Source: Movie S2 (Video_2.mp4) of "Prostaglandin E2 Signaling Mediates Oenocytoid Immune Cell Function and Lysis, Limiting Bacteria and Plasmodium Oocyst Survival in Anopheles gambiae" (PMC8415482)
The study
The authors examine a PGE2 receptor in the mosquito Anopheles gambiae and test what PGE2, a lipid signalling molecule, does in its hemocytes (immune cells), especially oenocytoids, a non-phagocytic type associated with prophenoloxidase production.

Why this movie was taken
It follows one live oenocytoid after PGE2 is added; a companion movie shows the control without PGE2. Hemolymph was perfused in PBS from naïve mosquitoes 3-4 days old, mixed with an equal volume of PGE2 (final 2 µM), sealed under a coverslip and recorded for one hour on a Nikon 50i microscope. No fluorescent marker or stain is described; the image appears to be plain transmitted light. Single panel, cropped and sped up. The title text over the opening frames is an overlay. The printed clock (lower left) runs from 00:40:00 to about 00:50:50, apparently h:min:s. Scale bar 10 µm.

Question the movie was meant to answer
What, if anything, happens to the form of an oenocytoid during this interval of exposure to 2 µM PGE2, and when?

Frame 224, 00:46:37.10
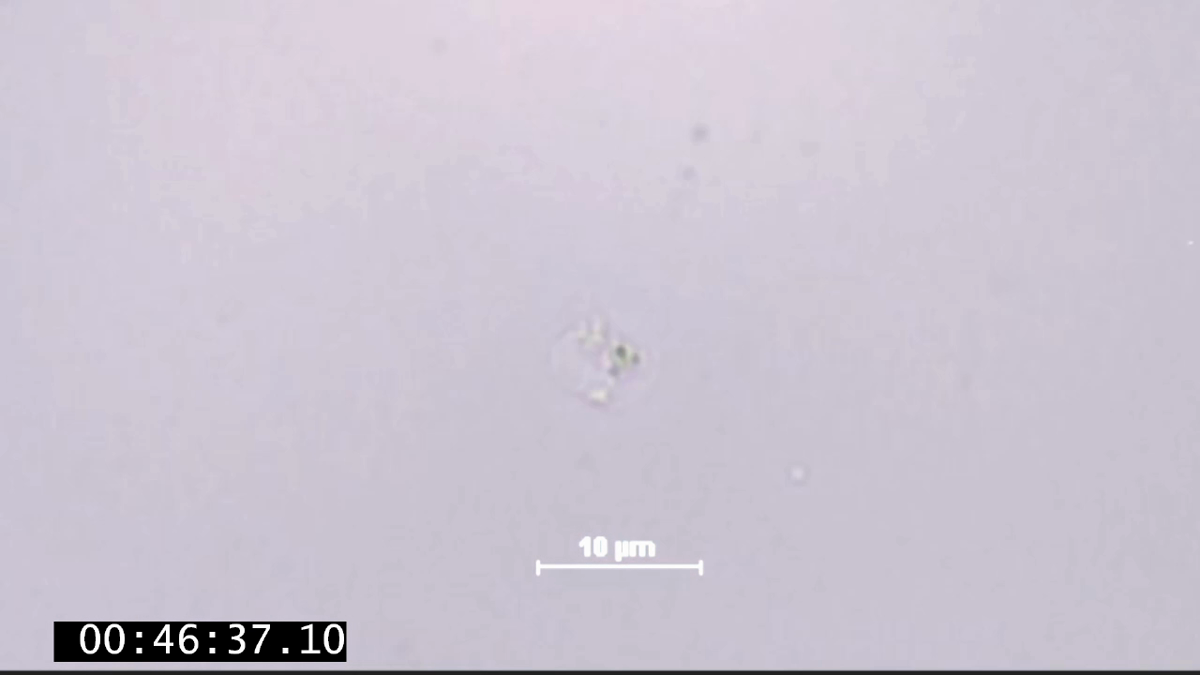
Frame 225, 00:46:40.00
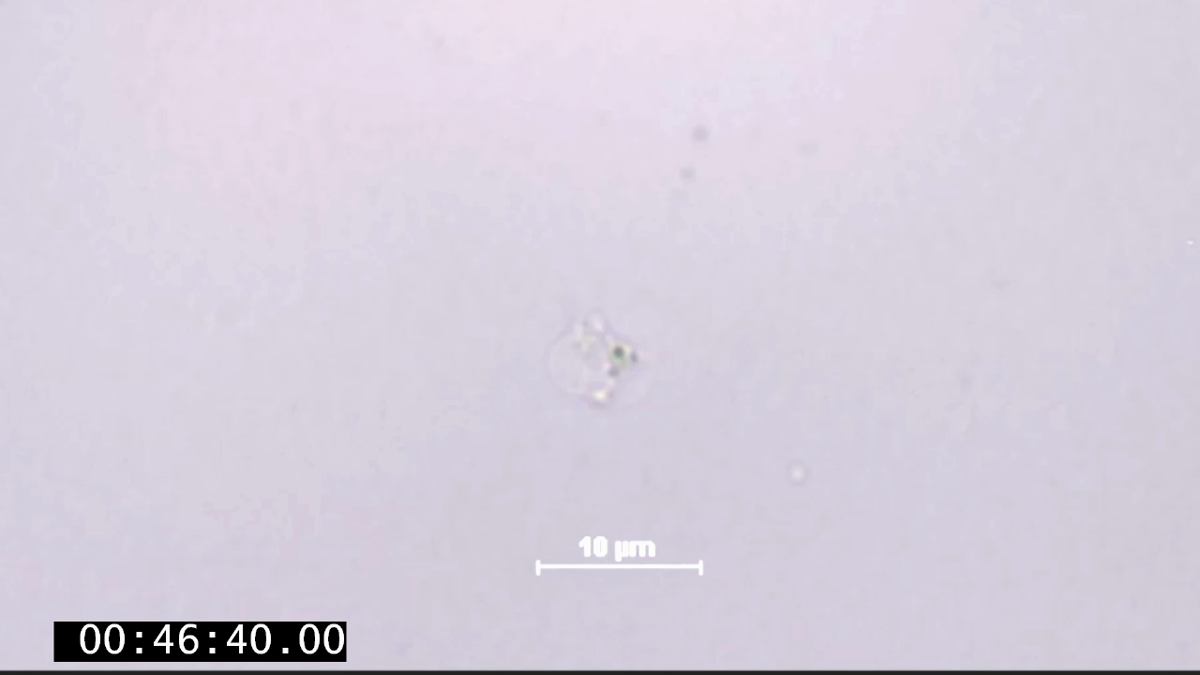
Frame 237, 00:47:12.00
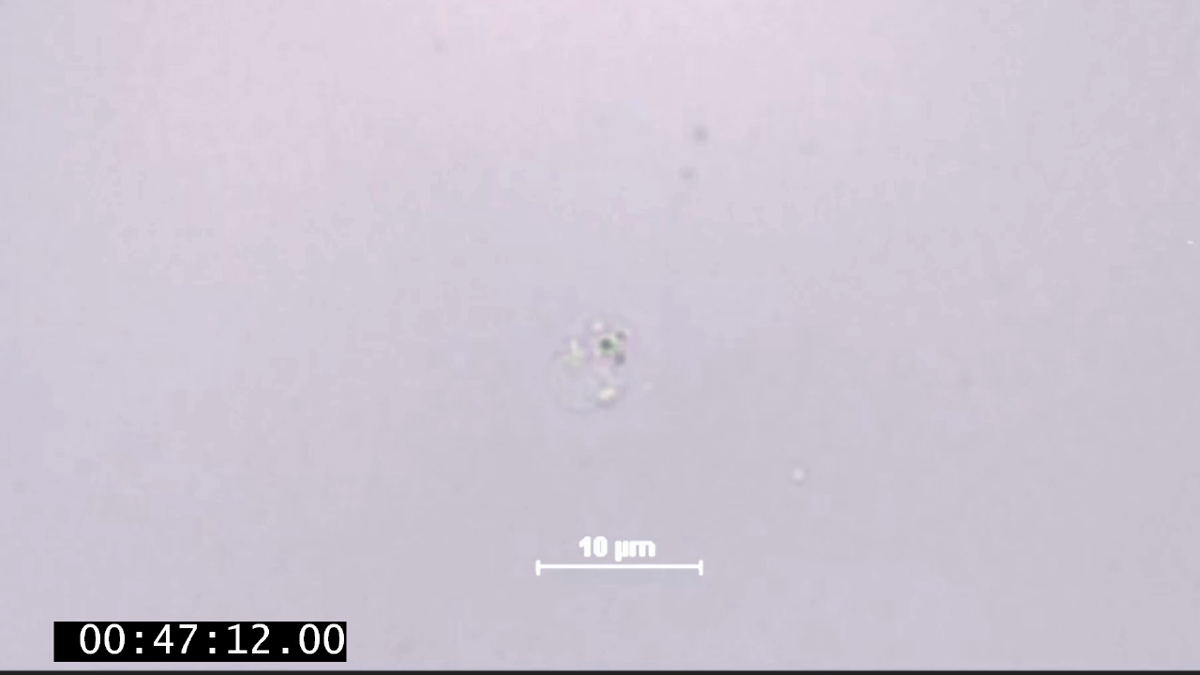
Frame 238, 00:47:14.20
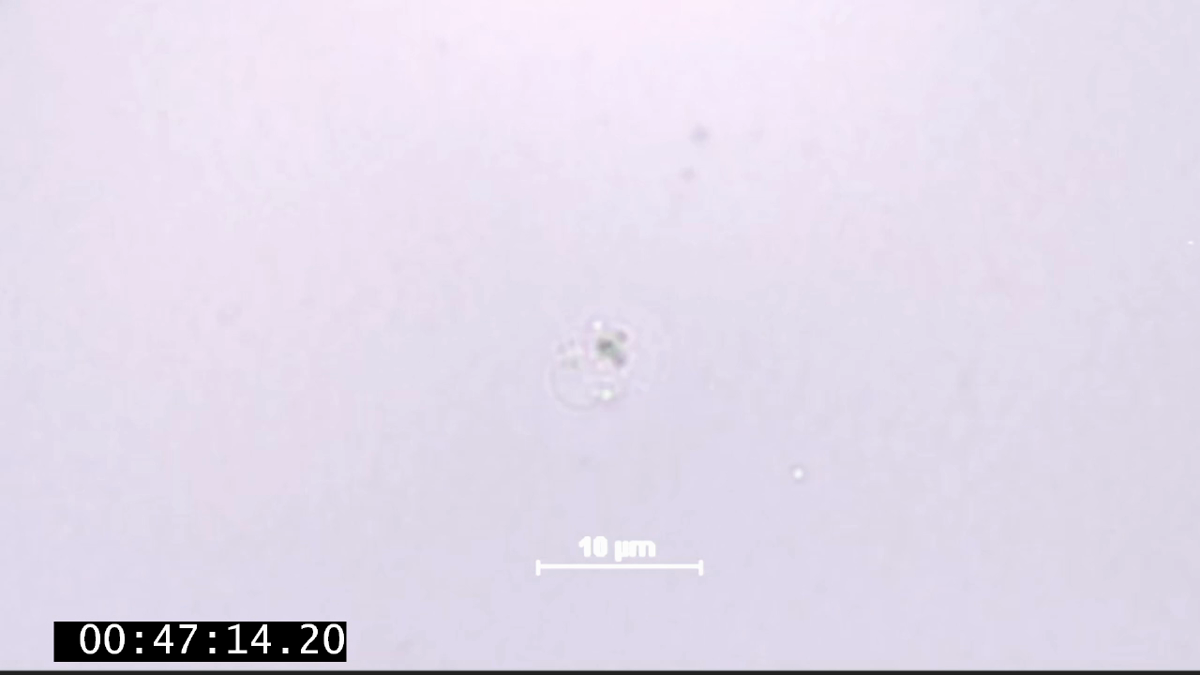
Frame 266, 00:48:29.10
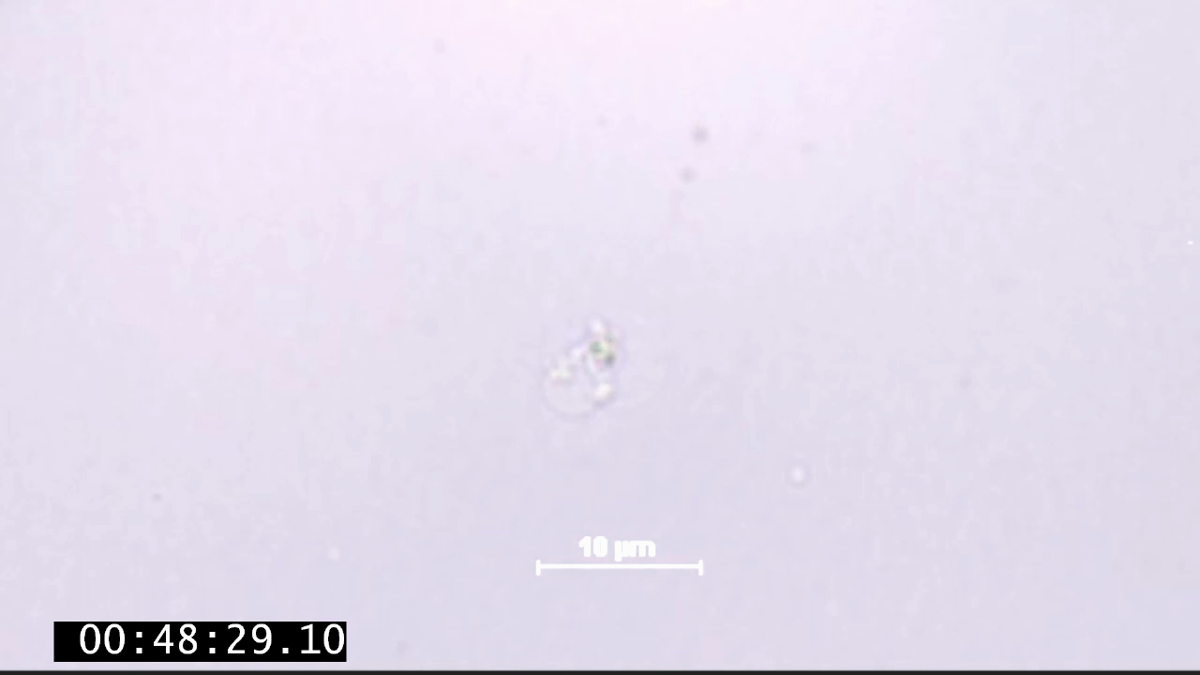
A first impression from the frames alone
A smooth clear bulge forms after lysis, eases outward and then holds its size. Frames: a thin continuous arc appears from about 00:46:21, moves outward, becomes rounder at about 3.6-4 µm across, and stops at about 00:48:24 while focus on the settled particle is constant over the last minute of travel. Established: ruptured membranes can reseal into vesicles, and membrane freed from the cortex can bulge. Inference: a cell that has lost its dense contents may still enclose space under slight tension, so lysis might be a transient opening and not complete disintegration.

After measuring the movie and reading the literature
Burst mosquito cell leaves a round, lasting body
In one filmed mosquito immune cell that burst, a smooth round body about 4 micrometres wide slid partly out of the remains without clearly growing; whether it is the nucleus or a membrane bubble was not tested.

Limits first. This is one cell, and 1 of 3: two other lysing oenocytoids (S6, S8) show granules without a clear round body, judged by eye. What the body is, whether it is sealed and whether PGE2 causes it cannot be tested in unstained brightfield movies.

The oenocytoid keeps a sharp outline until about 45:52, loses rim contrast within three frames and becomes a pale ghost with a granule cluster. The first reader saw a clear bulge form, ease outward and stop, and suggested that the membrane had resealed under slight tension.

The bulge is real. A smooth arc on the granule-poor side moves outward and stops near frames 250-260, while fixed specks barely move. Ring scores beat background in 12 of 12 frames tested, though that null was lenient.

Two details change. Its sudden appearance at frame 218 is partly optical, because focus jumps in that very frame, and a clear zone is visible from about 213. And from frame 225 it shows no net growth: its radius stays near 2.1 um, with a 0.2 um rise between 229 and 233, and then falls to about 1.8-1.9, while its centre shifts about 1.35 um. The later advance is a round object sliding. Before 225 the fits are unstable, and single-frame scores scatter by up to 0.4 um, so a fast early filling remains possible.

A larger, much fainter envelope on the opposite side also moved outward, by about 1 um, until frame 241. It had no null test. The simplest reading, at about 45%, is a nucleus slipping partly out of a swollen plasma-membrane remnant. Against it: no stain, a body large for an oenocytoid nucleus, no nuclear outline before lysis, and no such body in the other lysing cells. A vesicle closed within seconds is nearly as likely (35%). 'Lysis as a transient opening' is not supported; smooth roundness does not show sealing. I withdraw an interior-brightness argument, because the same spot was as bright before lysis, when it lay outside the cell.

PBS controls S1 and S5 stay intact, so they cannot separate PGE2 from lysis itself.

The source paper reports rupture only. Figure 5C prints this ghost at 50 min with the round outline faintly visible and undescribed. Nuclear rounding and membrane balloons at lysis are known in mouse macrophages (PMC6294780). What is left as new is a single undescribed example in a mosquito oenocytoid. A DNA dye with a membrane dye during lysis would separate nucleus from vesicle.

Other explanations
1. Closed vesicle or bleb (resealed plasma membrane or a large vacuole) that formed or filled within about 40 s of lysis and was then displaced, about 35%. For: smooth, round, persistent; absent in S6 and S8, as expected of an occasional event; fits before frame 225 cannot exclude filling. Against: no net growth afterwards; a second envelope may already account for the plasma membrane (inference).
2. The reader's version, membrane easing outward under slight tension and so evidence of resealing, about 12%. Against: radius is flat to falling while the edge advances after 225. For: radius rises about 0.2 um between 229 and 233, and early frames are unreadable. Sealing is untested either way.
3. Focus or diffraction artefact, about 5%. It explains the sudden appearance at 218, but not displacement at steady focus after 239.
4. Something else, such as an open membrane sheet seen edge-on, about 3%. Not tested.

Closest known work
Nearest: PMC6294780 (opened, passages), mouse macrophages; the nucleus rounds and condenses at plasma-membrane rupture in pyroptosis, and balloon-like protrusions accompany loss of membrane integrity in necroptosis. Same: a round nucleus or balloon at lysis. Different: mammalian cells, dyes, defined death pathways. Left as new: only that one lysed mosquito oenocytoid shows a round body sliding out beside a second faint envelope, identity unknown.
PMC6994697 (opened, passages): label-free imaging; large persistent blebs and swelling before rupture in prostate cell lines. Different: the blebs precede rupture.
PMC6646922 (opened, passages): ruptured Drosophila crystal cells; no round remnant in passages read.
PMC9545522 (opened, passages): Anopheles megacytes shed vesicles; different cell type.
PMC6138659 (search listing only): chromatin swelling in NET release; a lead only.
Searches returned no description of such a remnant in mosquito oenocytoids; coverage is limited to open papers.

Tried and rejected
A first circle search locked onto granule rims. A ray fit failed for the right envelope and fitted poorly at several frames on the left (for example 238 and 259). A check was used for the left body; for the right envelope only edge distance is used. A check's coarse scores disagree with a check at 226 and 244 (reported above). Interior-brightness comparison withdrawn as uninformative. First speck coordinates were wrong for two of three specks, redone in a check. First S6 crop cut off the cell, and the S8 crop was tight; both redone in a check. Scale bars imply about 5 um oenocytoids in S2 but about 8 um in S5 (inferred), so absolute sizes may be off by about 1.6-fold; ratios are unaffected. No duplicate frames found from 71 on. Not run: circle fit on S6 and S8, a matched null, opening S3 and S7 (call and movie limits reached).

